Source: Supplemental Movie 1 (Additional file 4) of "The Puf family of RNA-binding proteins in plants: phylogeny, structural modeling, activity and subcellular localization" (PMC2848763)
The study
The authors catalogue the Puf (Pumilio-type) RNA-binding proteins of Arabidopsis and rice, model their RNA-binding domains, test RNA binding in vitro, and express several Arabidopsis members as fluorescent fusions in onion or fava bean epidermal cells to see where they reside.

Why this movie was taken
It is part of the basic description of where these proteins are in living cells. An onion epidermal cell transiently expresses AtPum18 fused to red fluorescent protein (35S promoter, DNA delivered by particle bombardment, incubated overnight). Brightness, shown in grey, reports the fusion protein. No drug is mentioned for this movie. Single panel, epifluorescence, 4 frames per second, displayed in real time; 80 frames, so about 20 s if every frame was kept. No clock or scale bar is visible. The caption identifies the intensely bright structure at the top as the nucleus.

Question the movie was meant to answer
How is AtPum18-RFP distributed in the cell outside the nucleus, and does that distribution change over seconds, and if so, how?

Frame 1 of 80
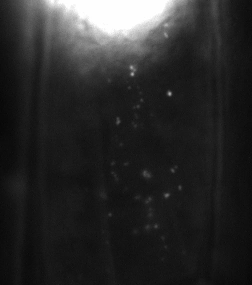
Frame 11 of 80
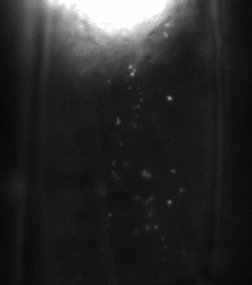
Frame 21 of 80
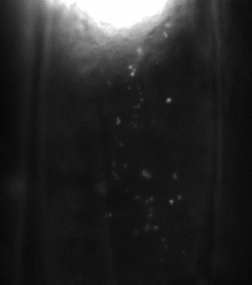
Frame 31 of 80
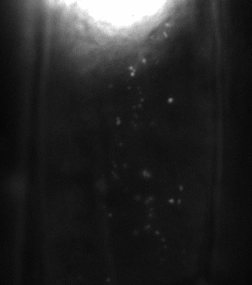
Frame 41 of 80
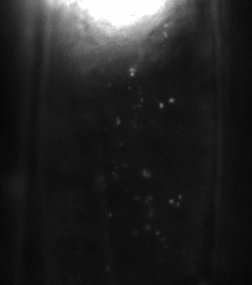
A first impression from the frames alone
Separate AtPum18-RFP puncta arrive one after another at the same place, park there and form a lasting triad. Seen: at the start the bright punctum and its fainter neighbours are well apart. The bright one slides outward and stops by about frames 11-16. A fainter one follows a curved path and stops beside it by about frames 25-30. Another leaves its starting place near frame 19, retraces almost the same curve and stops beside both by about frames 43-48. The three then remain close together for at least 4-5 s. An even fainter punctum overlaps one of them near frame 10, so identities there are uncertain. The notes described these as individual starts and stops, not as accumulation at a common site. Inference: the site could be a docking or capture place (ER contact, actin-bundle end, cortical anchor), a dead end of flow, or an early stage of granule clustering. The puncta stay resolvable, so fusion is not shown.

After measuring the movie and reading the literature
RNA-protein specks share a route and linger together
In one plant cell, two glowing specks of an RNA-binding protein followed the same curved route about five seconds apart, slowed over the same stretch and lingered beside a third that came another way; a fourth speck passed without stopping and the trio kept shifting, so a special docking site is not shown.

What cannot be tested comes first. There is one gathering in one cell, no second untreated movie, and no actin, ER or P-body marker. What is seen is therefore a description of movement; any cause is untested.

The cell expresses AtPum18-RFP, which fills the nucleus and labels several dozen cytoplasmic specks, most nearly still. The first reader saw three gather far from the nucleus. The gathering is real, but "arrive at the same place and park" overstates it. Drift is below 0.2 pixel, and each speck was fitted through the movie. A comes from the left, rests for about 11 s and moves on. B does not stop at frames 25-30 but creeps until about frame 57-60. C leaves at frames 17-20 and repeats B's curve: a 21-frame shift, about 5 s, aligns the two to 1.2 pixels rms. Another speck, G, follows F's path elsewhere in the cell. All three stay within 10 pixels of each other from frame 38 to the end, but they rest at different points and A slides past B. D, a fourth, passes and leaves, so 3 of 4 tracked specks linger.

Some measurements favour a special place. B and C both slow over the same stretch, and after frame 64 C falls short of B's timed path by 4-6 pixels. It rests a steady 6 pixels behind B, a gap the microscope resolves. Others do not: field-wide clustering is at chance, and the convergence is rare if directions are random (P=0.0007-0.005) but only marginal for 90-degree downstream travel (P=0.02-0.09). Narrower cones range from 0.0003 to 0.08 depending on the end frame. The event was chosen after the fact.

The latrunculin movie has no gathering, and no speck moves more than 10 pixels (0 of 28, against 6 of 26). Median displacement is unchanged, so it removes long trips rather than all motion, and cannot test a parking site.

The best explanation remains ordinary stop-and-go traffic on a shared strand with overlapping pauses, about 65%. A local slow zone (20%) or C held behind B (10%) is not excluded. That the strand is actin is inferred from the paper.

The paper reports stop-and-go movement and latrunculin arrest, and its stills (Figures 8-10) show no tracks. The nearest opened paper describes temporary clusters or chains of plant Golgi bodies. What is left as new is one repeated-route pair and one three-speck gathering of Puf granules: a new case of a known kind.

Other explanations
1. Local slow zone or capture patch, about 20%. For: 3 of 4 tracked specks linger, B and C slow over the same stretch, C rests where B had been at about frames 30-36. Against: rest points differ by 6-10 px, B creeps through, D passes on a diverging path, A leaves.

2. C held behind B, or both on one moving element, about 10%. For: C follows the 21-frame-lagged path to within about 1.4 px in most samples up to frame 64, then falls 4-6 px short; BC spacing stays 5.6-6.3 px. My earlier worry about resolution fails: A and B were fitted separately at 4.3 px, so 6 px is not a blur limit. Against: step correlation BC is 0.05 in x and 0.58 in y; one pair only.

3. Dead end of flow, about 2%: A moves on.

4. Granule clustering or pre-fusion, about 2%: no merging, and A moves past B rather than fusing.

5. Projection of different depths, about 1%: A-C keep sharp widths (1.4-2.0 px) while D and F blur out; a small axial offset cannot be excluded.

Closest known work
Nearest, opened in passages: PMC5853478. Plant Golgi bodies in mRFP-AtCASP lines form clusters or chains, often temporary, dissolving after a few seconds as individuals continue. Same: transient grouping of motile particles. Differs: Golgi, with a golgin tether overexpressed.

PMC2848763 (source, opened): same movie, stop-and-go, latrunculin-sensitive.
PMC8153422 (opened): plant P-bodies in slow, medium and fast classes; fast and medium are lost in myosin xi-k. No serial arrivals in passages read.
PMC13680970 (opened): organelle runs and pauses; anchoring to microtubules lengthens pauses.
PMC7322076 (opened): ER exit sites captured and released by Golgi stacks, cytoskeleton-independent; a true capture case.
PMC2504477 (opened): myosin-decorated actin and organelle streaming; background.
PMC59480 (Golgi stop-and-go, 1999): could not be opened.

Left as new: only the description of one Puf-granule pair repeating a route and one three-speck gathering. Ten searches found no such report for Puf granules, which is weak evidence of absence.

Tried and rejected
Drift or spliced frames: none. Identity swap of B with D: unlikely from position, brightness and blur. Excess clustering: first test gave excess triplets, but split tracks were counted twice; single-time detections removed it. Rigid co-movement: step correlations are mixed (AB 0.67/-0.55, AC -0.20/-0.09, BC 0.05/0.58). "6 px is a resolution limit": withdrawn. "Latrunculin lowers displacement overall": narrowed to the long-excursion tail. One chance P at one end frame: replaced by six. Physical units: no scale.

